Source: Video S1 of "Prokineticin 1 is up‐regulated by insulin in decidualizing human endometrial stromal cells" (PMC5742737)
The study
The authors isolate stromal cells from endometrial biopsies of healthy, regularly cycling women. They study how insulin affects PROK1, a secreted angiogenic factor, and test what added PROK1 does to stromal and trophoblast cells.

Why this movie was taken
It belongs to a wound healing (scratch) assay on undifferentiated primary stromal cells. A confluent layer was scratched with a 200-µl pipette tip, washed and filmed in medium with 2% charcoal-stripped serum. The caption names no treatment; a companion movie has 50 ng/ml PROK1, so this one is taken to be the control without PROK1. No fluorescent marker is mentioned; the image is greyscale transmitted light. It was recorded with a 10× objective at 37°C and 5% CO2, as tiled fields, one capture every 15 min for 24 h (96 frames). Single panel with black borders above and below; red scale bar 500 µm; no printed clock.

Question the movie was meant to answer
How do the stromal cells and the scratched area behave over 24 h without added PROK1?

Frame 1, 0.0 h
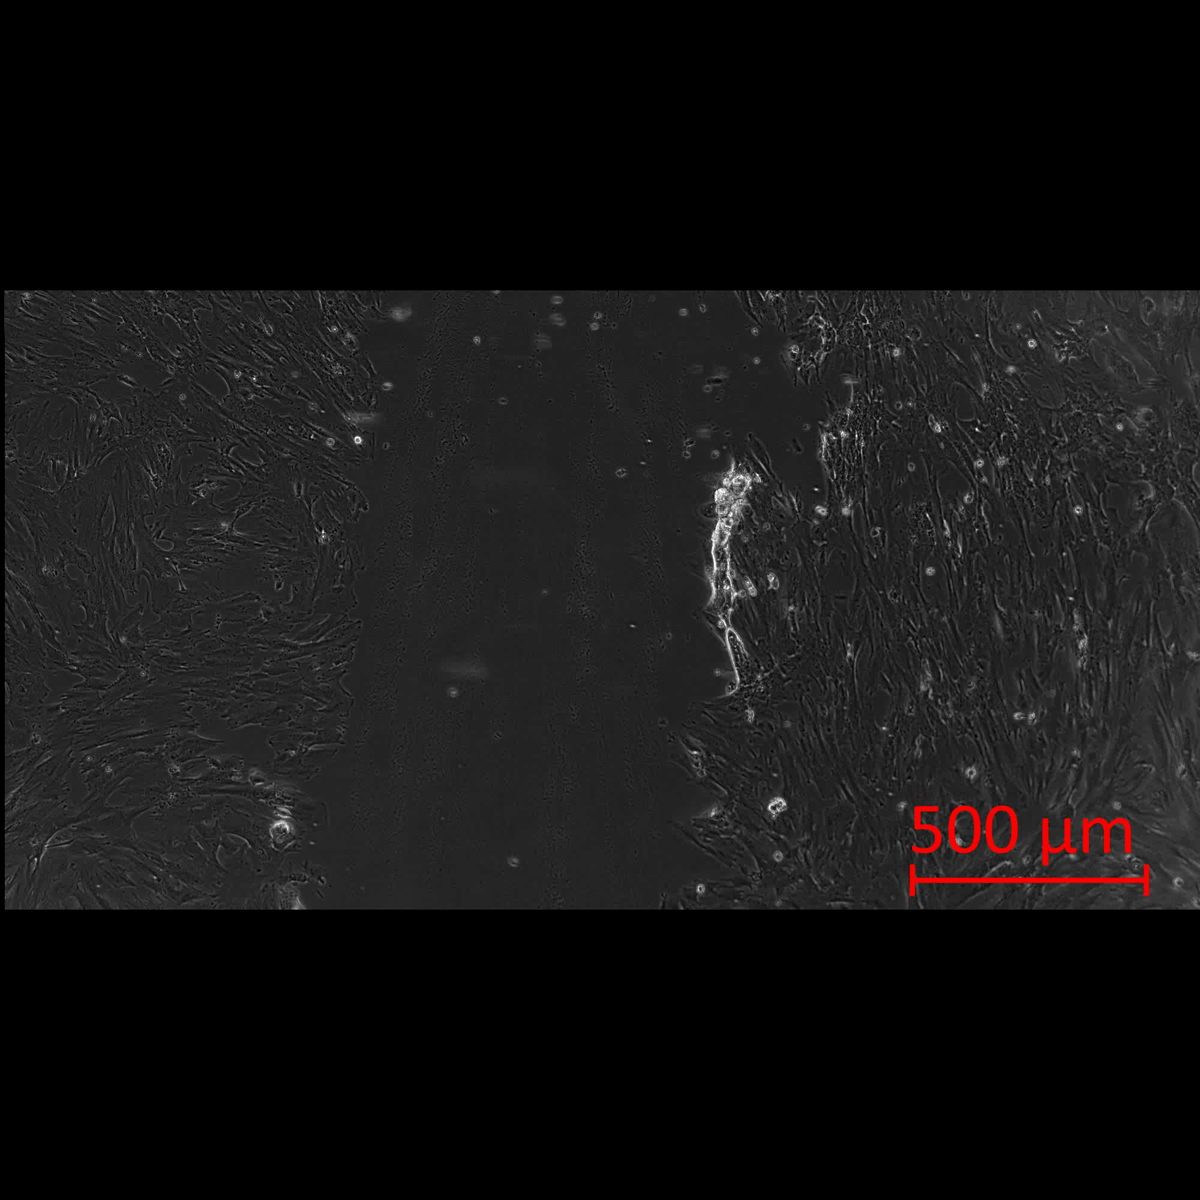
Endometrial stromal cells are the fibroblast-like cells of the uterine lining. They are spindle-shaped, grip the matrix through focal adhesions, pull with actomyosin, and crawl by extending lamellipodia. In the body they help rebuild the lining after menstruation and, once decidualized, can move around an implanting embryo; these cells are undifferentiated. In culture they pack into aligned, swirling sheets without the tight epithelial junctions that make a sheet advance as one, so fibroblast-like cells usually close a wound as loosely coupled individuals. The scratch removes neighbours on one side, which frees edge cells from contact inhibition and lets them polarise toward open space. Low, stripped serum should limit proliferation and steroid input, so this presumed control tests how far the cells' own motility carries them without added PROK1.

At the start, the wound is fresh and essentially cell-free, roughly 700–900 µm wide. On one side the cells lie in swirls, many pointing toward the gap; on the other they run mostly parallel to it, so they may have to turn before invading. On that side, part of the margin is a phase-bright, thick ridge with rounded cells, probably sheet peeled and rolled back by the tip. Scattered round bodies are probably detached or dying cells. No clear migration front has formed yet.

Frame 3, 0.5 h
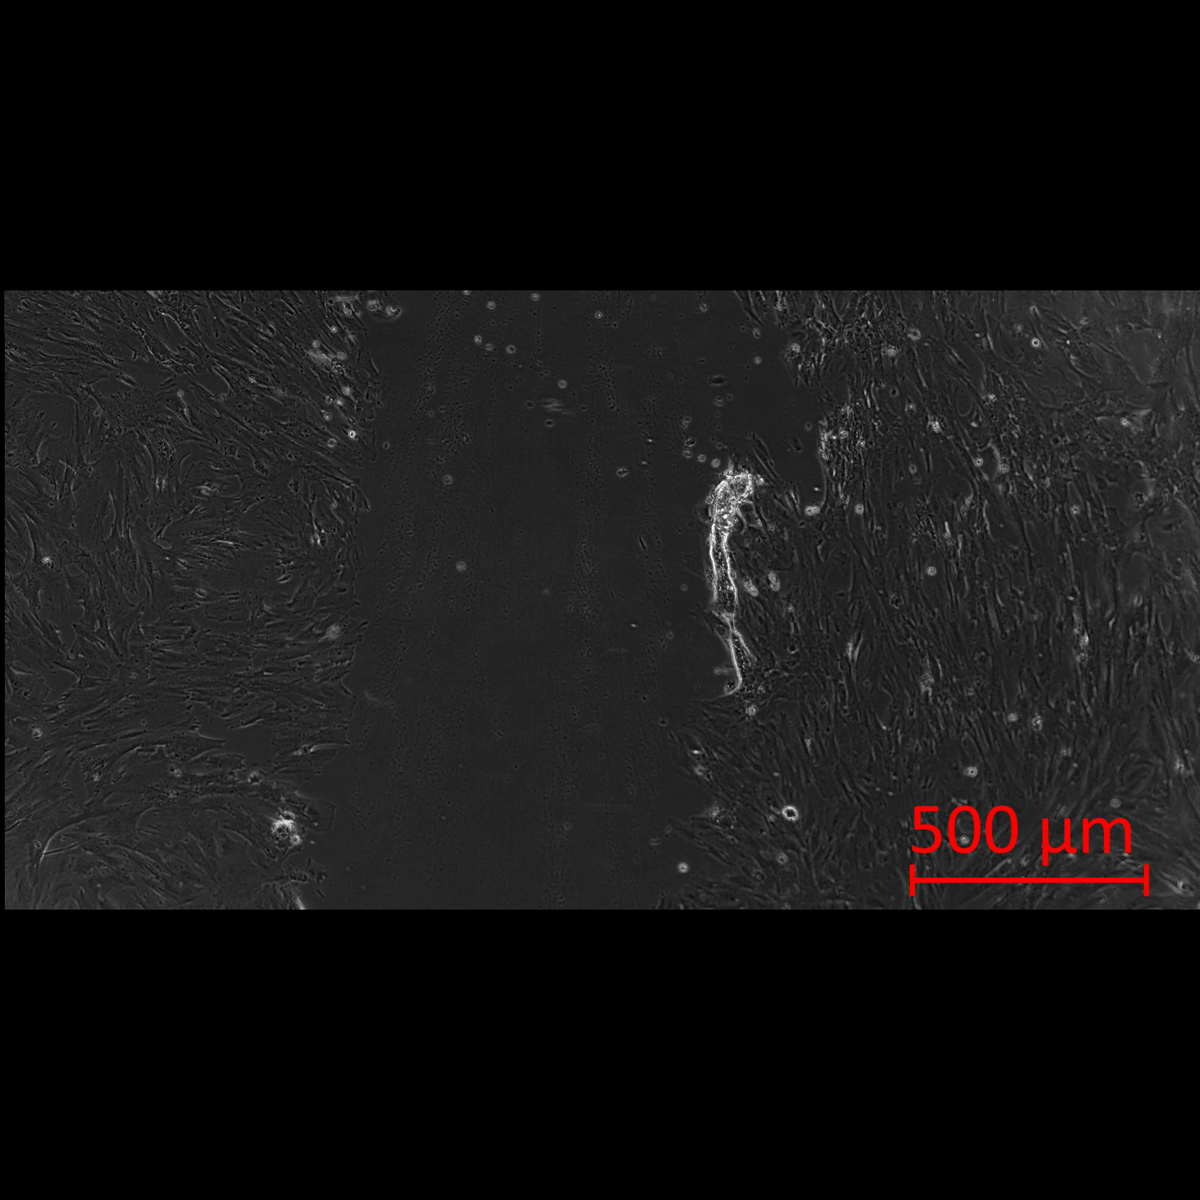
The stromal sheet has not begun to invade. After half an hour both margins sit essentially where they were, and no cell body has clearly crossed into the gap. This fits a lag in which edge cells must rebuild adhesions and polarise before they can crawl; signalling that starts within minutes of wounding in other cultures would be invisible here without a marker.

The fastest response is in the damaged margin. The bulging, rounded cells at the head of the thick ridge have merged into a lower, more compact mass, and below it the ridge has smoothed into two continuous bright borders around a granular strip. That supports a folded flap of sheet still joined to the layer. Its cells are probably contracting through actomyosin and re-adhering to each other, though passive settling of the flap could contribute.

Many rounded bodies shift place between captures, consistent with loose cells drifting in the medium rather than migrating, while some on the layer stay put.

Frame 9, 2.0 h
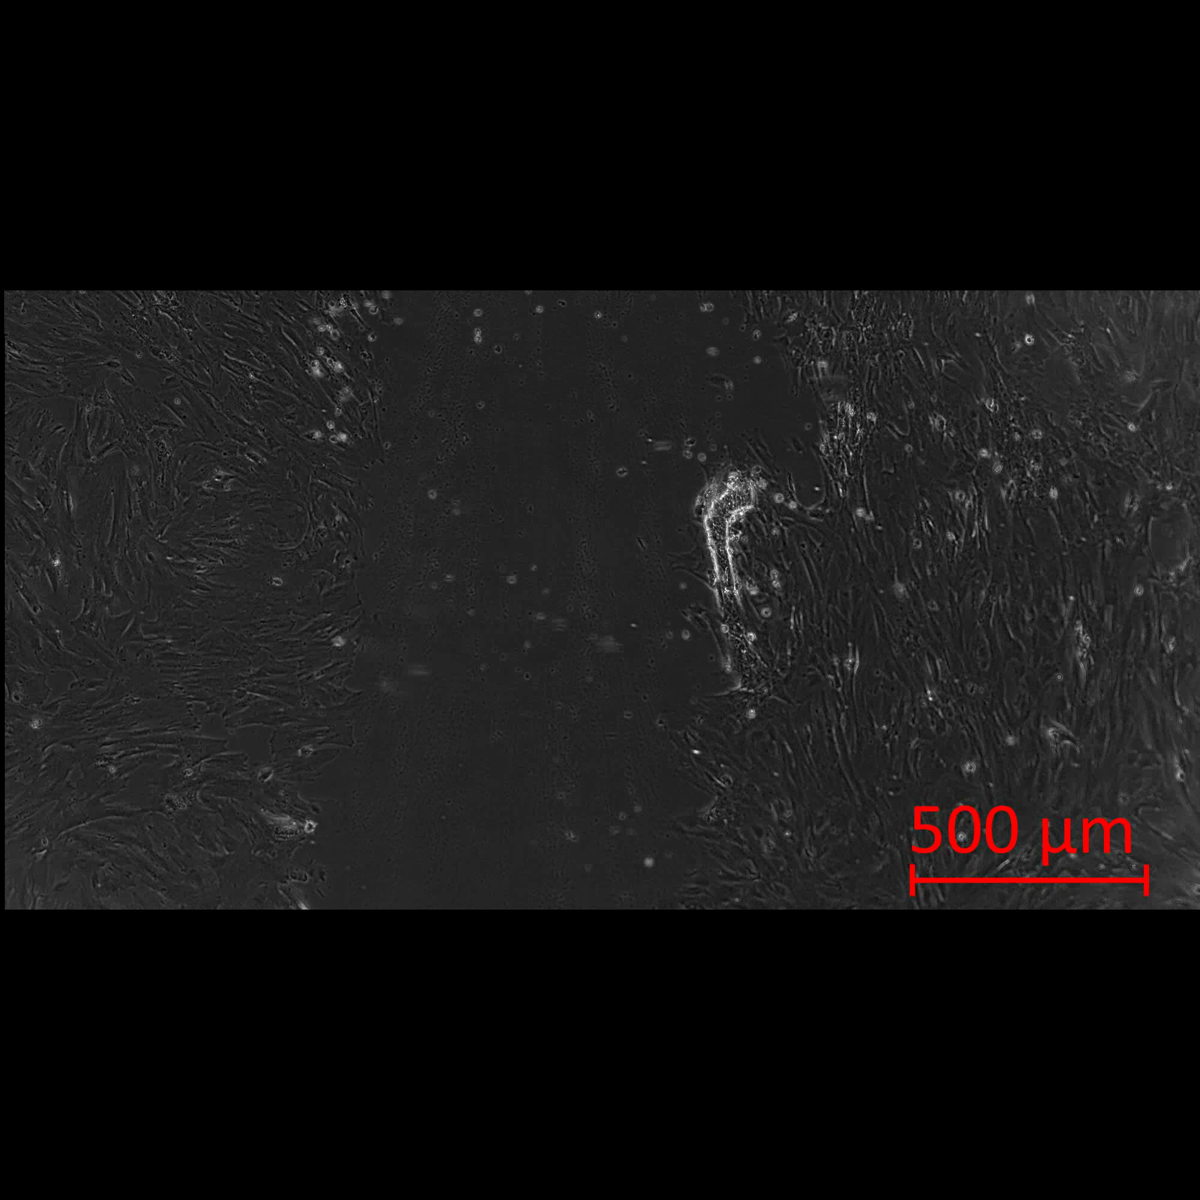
The stromal cells in the folded flap are flattening back onto the dish, while the wound as a whole has barely begun to close. The flap's lower end thins first: from about 1.3 h its bright borders break up there, leaving low, granular cells and a much shorter thick ridge by 2 h. The head then broadens, with a skirt of flatter cells around its rim. Phase brightness here tracks thickness, so its stepwise loss suggests that cells regain integrin attachments and spread by actin-driven protrusion. Passive settling may help, but the slow progression and the thin processes now reaching from the flap into the gap favour active spreading. This weakens my earlier emphasis on contraction.

Near the opposite margin, a bright, rounded clump elongates and dims, probably also respreading. Behind that margin, one cell rounds up by 1.5 h, becomes two lobes at 1.8 h and lies low again by 2.0 h, in place. That is the sequence of mitotic rounding, cleavage and re-adhesion, so at least one cell divides despite low serum. Elsewhere both margins stay almost in place, so most edge cells are still polarising or only starting to protrude.

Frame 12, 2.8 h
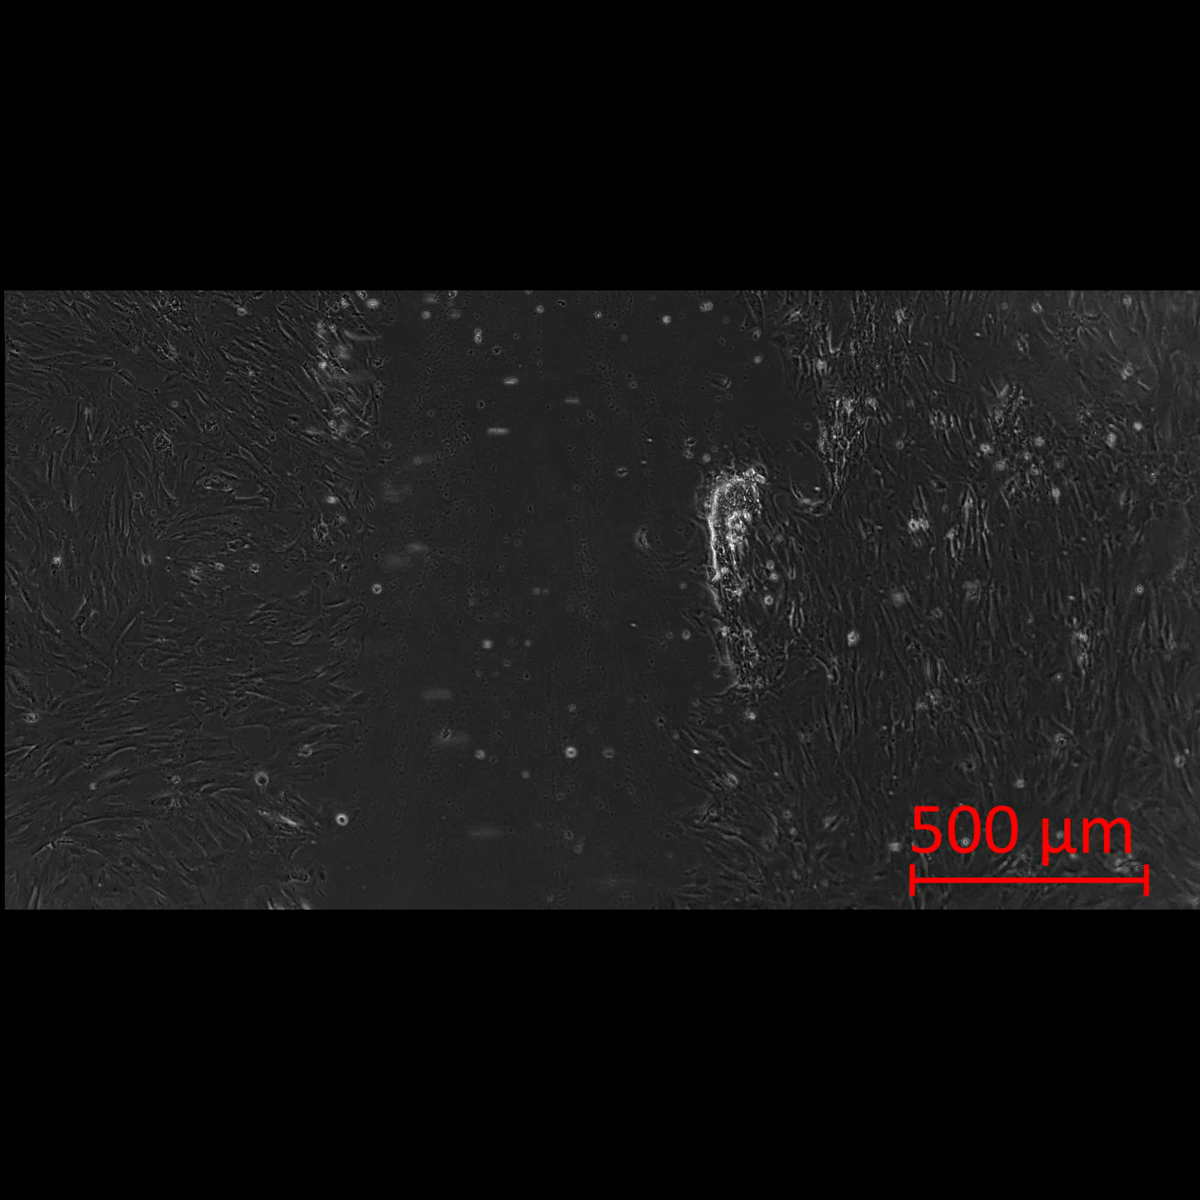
The folded flap is still opening out into the stromal layer, and the repair has now reached its thick upper part. Its inner border, facing the intact sheet, stays continuous until about 2.3 h, then breaks into rounded lobes and is largely gone by 2.8 h, while the border facing the wound persists. Cells on the inner side are probably releasing their hold on one another and regaining substrate, whereas the outer fold stays thick, perhaps still under tension. Local detachment could also produce the lobes.

In the notch between the flap and the neighbouring sheet, thin cells lie along a curved edge that becomes more distinct, consistent with alignment along a contractile margin. On the opposite side, a rounded body moves steadily about 70 µm from the respreading clump into the gap; it may be crawling or only loosely tethered and drifting.

Neither margin has advanced broadly, so polarised migration remains limited at this stage.

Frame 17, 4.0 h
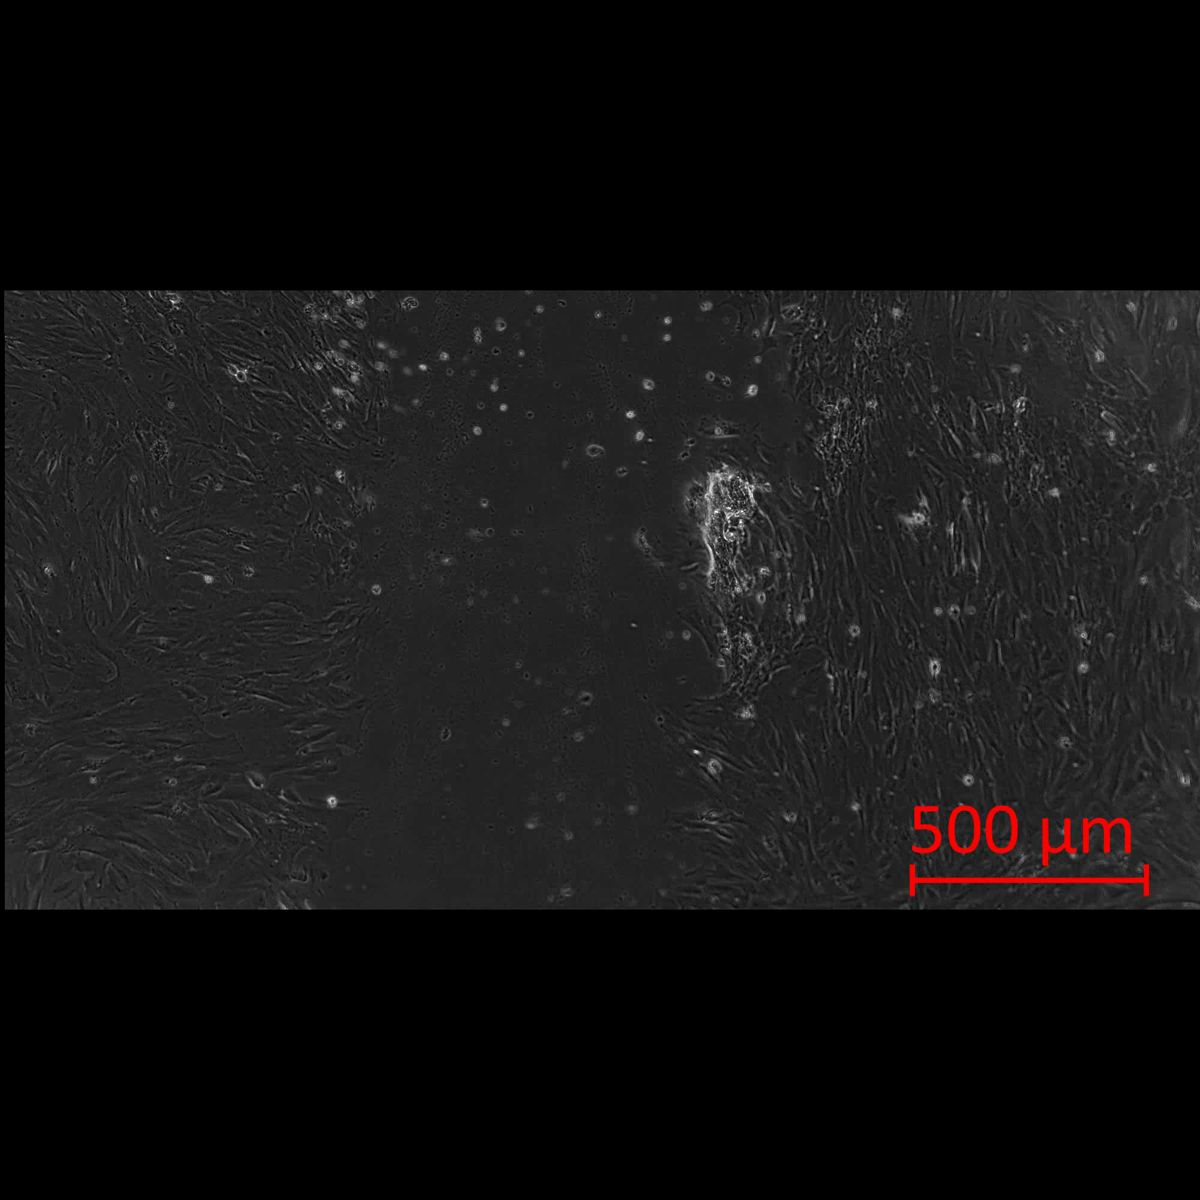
The stromal cells around the folded flap are moving from reattachment to local invasion. In the notch beside it, the curved edge loses its clear outline by about 3.3 h, and separate spindle cells then lie across its former line, many angled toward the open space. This weakens my contractile-margin reading: a lasting actomyosin cable should hold the edge together, whereas these cells seem to advance individually, probably by lamellipodial crawling.

The flap keeps flattening unevenly. Its wound-facing border shortens and becomes wavy, and the thick strip thins between the head and the lower remnant, leaving two patches joined by flatter cells. The head stays thick, with a granular lobe on its wound side by 4.0 h, perhaps cells spreading outward or a loose clump lodged there.

More rounded bodies appear in the upper gap by 4.0 h, probably loose cells drifting in rather than new cells from division. The opposite margin has barely advanced, so closure remains local.

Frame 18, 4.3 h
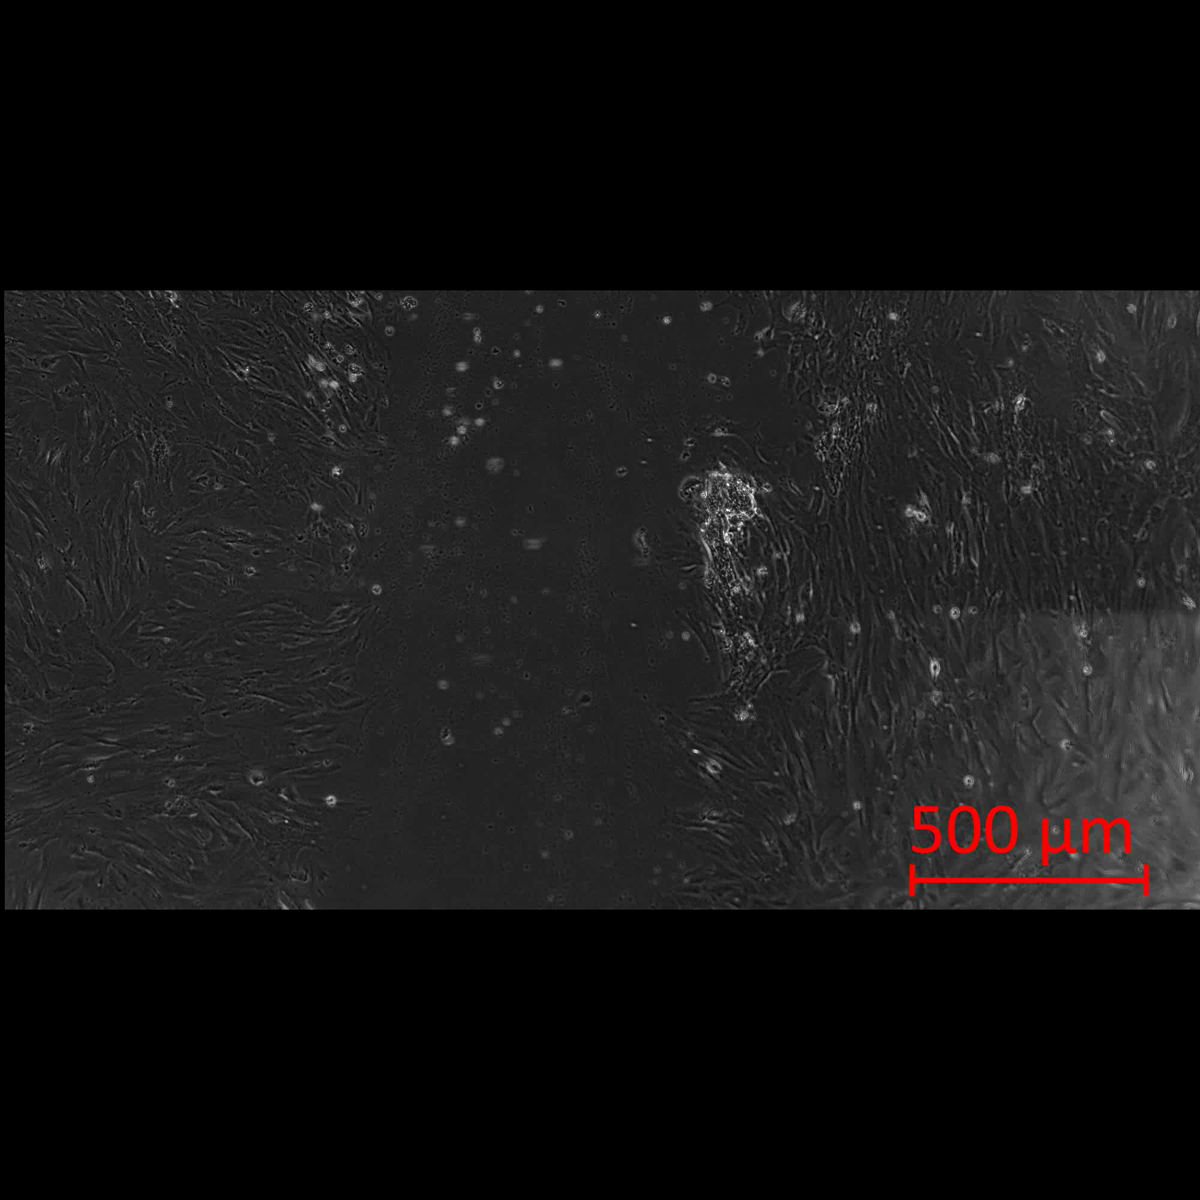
The outer fold of the stromal flap is now giving way, completing the pattern that began on its inner side. Its wound-facing border, still a long bright line at 4.0 h, loses its upper stretch within this short interval; lower down it is dimmer and bows slightly toward the gap. The strip beneath flattens into granular cells, while the head remains a thick, compact mass. So quick a change suggests that a few attachments holding the fold under tension gave way, letting the cells lower and spread, although passive slumping would look similar. The lobe beside the head is now rounder, with a sharp curved rim, which favours a lodged clump over cells spreading outward.

Many rounded bodies in the gap have changed place and several are blurred, supporting drift in the medium. Both margins are essentially unchanged, so closure has not accelerated. The brighter patch over the intact sheet is uneven tile illumination; the same cells remain beneath it.

